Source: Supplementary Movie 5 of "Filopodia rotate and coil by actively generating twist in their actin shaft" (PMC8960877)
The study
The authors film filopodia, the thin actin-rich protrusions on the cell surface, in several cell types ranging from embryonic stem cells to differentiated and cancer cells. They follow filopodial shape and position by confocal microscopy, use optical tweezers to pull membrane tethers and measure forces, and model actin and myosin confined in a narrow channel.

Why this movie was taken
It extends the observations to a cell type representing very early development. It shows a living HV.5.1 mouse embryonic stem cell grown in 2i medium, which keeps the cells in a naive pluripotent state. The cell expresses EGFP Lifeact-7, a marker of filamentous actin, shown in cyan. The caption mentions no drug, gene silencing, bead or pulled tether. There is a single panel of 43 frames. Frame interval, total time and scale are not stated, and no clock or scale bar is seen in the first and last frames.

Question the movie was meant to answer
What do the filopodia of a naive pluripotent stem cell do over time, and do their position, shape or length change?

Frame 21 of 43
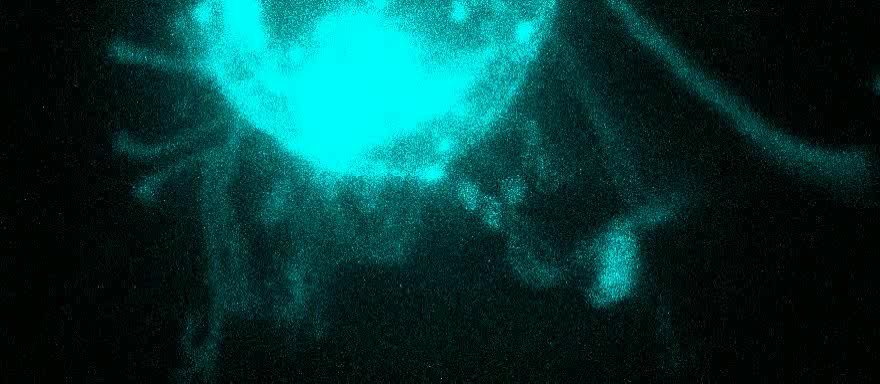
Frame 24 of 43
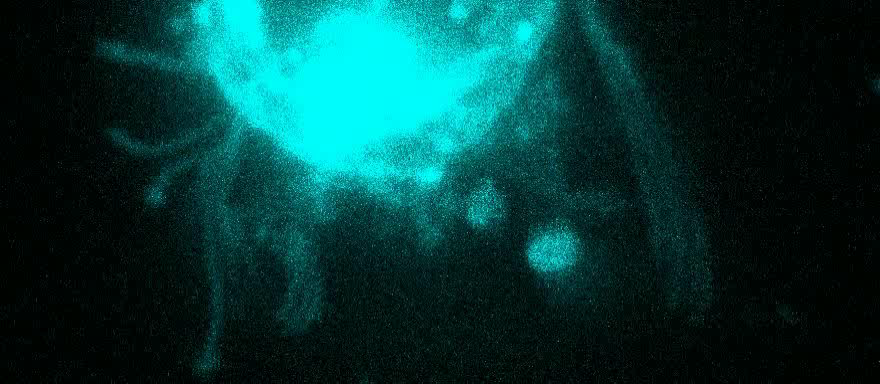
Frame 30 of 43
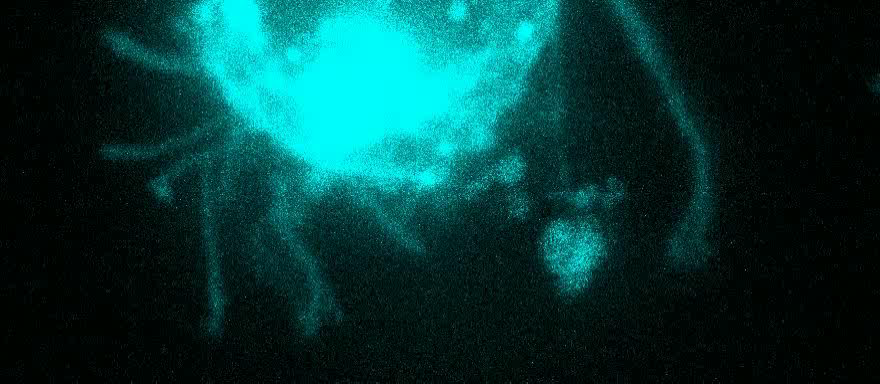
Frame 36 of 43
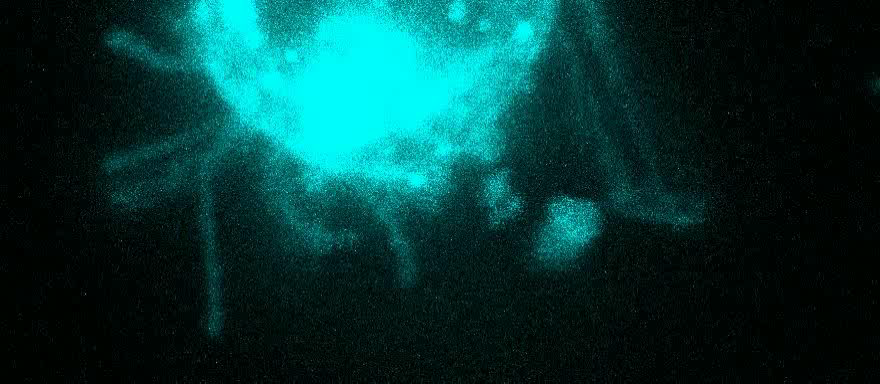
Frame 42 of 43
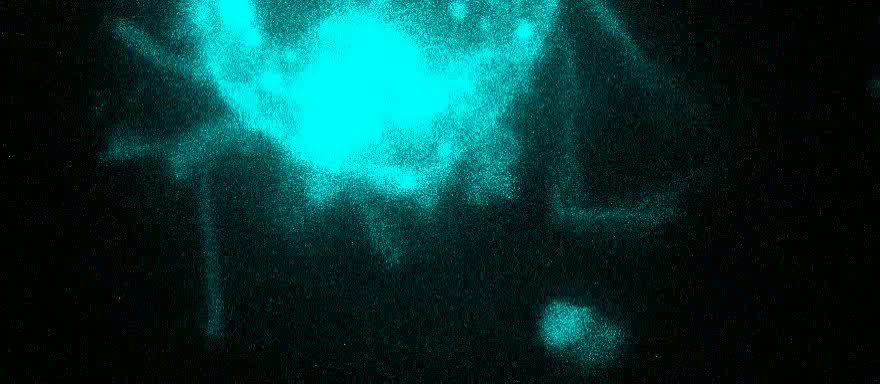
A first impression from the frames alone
The elbow stays at a similar place along the filopodium, so it may act as a fiducial mark on the actin bundle. Seen: in frames where both segments lie roughly in plane (19, 20, 22, 31, 32, 37-42), the outer segment is repeatedly about half as long as the visible shaft. The elbow does not march steadily toward the cell or the tip, although the shaft swings through large angles. Established: in a treadmilling filopodium, tip assembly and retrograde flow should carry a defect in the filaments rootward. Inference: flow in this bundle may be very slow, the bundle may have lost tip growth beyond the bend, or the elbow may be a standing structure held by the membrane or a local protein zone while filaments pass through. Any of these would be informative about how a naive stem cell filopodium can move violently without net turnover. Tilt makes single projected lengths unreliable, so only the lack of a steady trend is used.

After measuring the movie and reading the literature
Swinging stem-cell filopodium keeps a bend, flow untested
One thin protrusion on one mouse embryonic stem cell carries a sharp bend whose outer part stays roughly half as long as the inner part while it swings, but flat images without clock or scale cannot show that the bend, or the actin inside, stands still.

The tests that the claim needs cannot be run here: 3D lengths, a mark on the actin, and a frame interval. The one comparison bend with a scale moved. The idea of actin without flow is therefore untested.

What is seen is one filopodium on one cell. Beside the long process, a thin filopodium bends sharply; the elbow could be measured in 15 of 26 frames from 18 to 43. In seven consecutive frames (24-30) it could not be followed, so that it is one and the same elbow is inferred. How it formed is not recorded; earlier frames show only faint stubs.

The outer segment, in 11 frames with a visible tip, was 100 +/- 14 px, and 0.55 +/- 0.07 of the visible shaft, without trend. This supports the first reader's "about half as long".

The claim that the elbow's distance from the cell has no trend is weaker. The root lies in the cell's glare. With five plausible root positions, the overall slope was not significant for four and significantly rootward for one. The projected shaft was shorter late than early (201 to 179 px, p = 0.005 at the first root; p < 0.05 for three of five), yet lengthened by about 3 px/frame within frames 31-42 for all five. Tilt of a swinging filopodium in a projected z-stack would give such a dip and rise. So would real movement of the elbow or root. Simulation with a known root shows that a drift of 1 px/frame would be missed by the slope test in most runs (14% power). Only sustained drift of several px/frame is disfavoured.

In Movie 9, an MCF7 buckle drifted rootward, apex and trough both faster than the tip. The method can therefore find a moving bend, though that buckle was also coiling.

The best account is a bent filopodium carried round by swinging and rotation: the outer part points toward the cell in frames 18-22 and away from it in 31-42. The paper cites this movie for rotation and its authors describe rotation of kinked filopodia in the review file. Cause and mechanism of the bend are untested. In growth cones, bends sit at a cofilin-to-fascin transition; no such marker exists here, and a bend is a shape that filaments might pass through.

None of the figures viewed (1-5, 7, Supp. Figs 1 and 13) shows this cell or follows a bend's place along a stem-cell filopodium. What remains new is a small, inconclusive measurement on one filopodium.

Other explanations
1. The elbow really moves slowly (rootward, then outward) or the root slides: about 12%. For: early/late difference p<0.05 for 3 of 5 roots, 3 px/frame lengthening in 31-42, Movie 9 drift. Against: outer segment has no matching change; tilt explains both.
2. Standing hinge (membrane or local proteins, such as a fascin/cofilin transition) with filaments passing through: about 6%. For: growth-cone bends sit at that transition. Against: no marker here.
3. Very slow flow or no tip growth, elbow a true fiducial mark: about 4%. For: no net change in outer length in 11 frames. Against: poor power, no time base, shaft not constant.
4. Successive bends or different filopodia, identity lost in 24-30: about 10%. For: seven-frame gap, reversed direction. Against: same root area, similar lengths.

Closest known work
PMC8960877 (source, opened): same movie; rotation, kinked and buckled filopodia reported. Left as new: only the bend-position measurement on one filopodium, inconclusive.
PMC9068697 (opened, passages): nearest other work. Growth-cone filopodia bend at an inflection zone between cofilin-rich base and fascin-rich tip; about 90 degree kinks contain cofilactin; called a tunable hinge. Same: localised bend with a swinging distal part. Differs: neurons, two markers; no mESC.
Abstract only, not opened: PMC3605414 (filopodial shape stability theory), PMC2910478 (uneven binding proteins along filopodia), PMC5651867 (myosin X elongation that changes direction, a possible origin of an elbow), PMC10949937 (fascin slows cofilin).

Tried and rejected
Automatic fit alone: misplaces the elbow in frame 36 and overruns into the blob in 19 and 22; its restart spread is not measurement error. Outer length in frame 33: two ghosts, dropped; ratio changes from 0.57 +/- 0.10 (n=12) to 0.55 +/- 0.07 (n=11). A single fixed root: replaced by five trial roots, which weakened the no-trend claim. Slope alone: low power. Elbow's origin in frames 2-17: only faint stubs. Speed in nm/s for Movie 5: not computed, no clock or scale. Movie 9 as control: shows the method can find a moving bend, but that buckle is also coiling, so its drift need not be actin flow, and its seconds assume 160 s over 40 frames (7, 16 and 2 nm/s for apex, trough, tip).

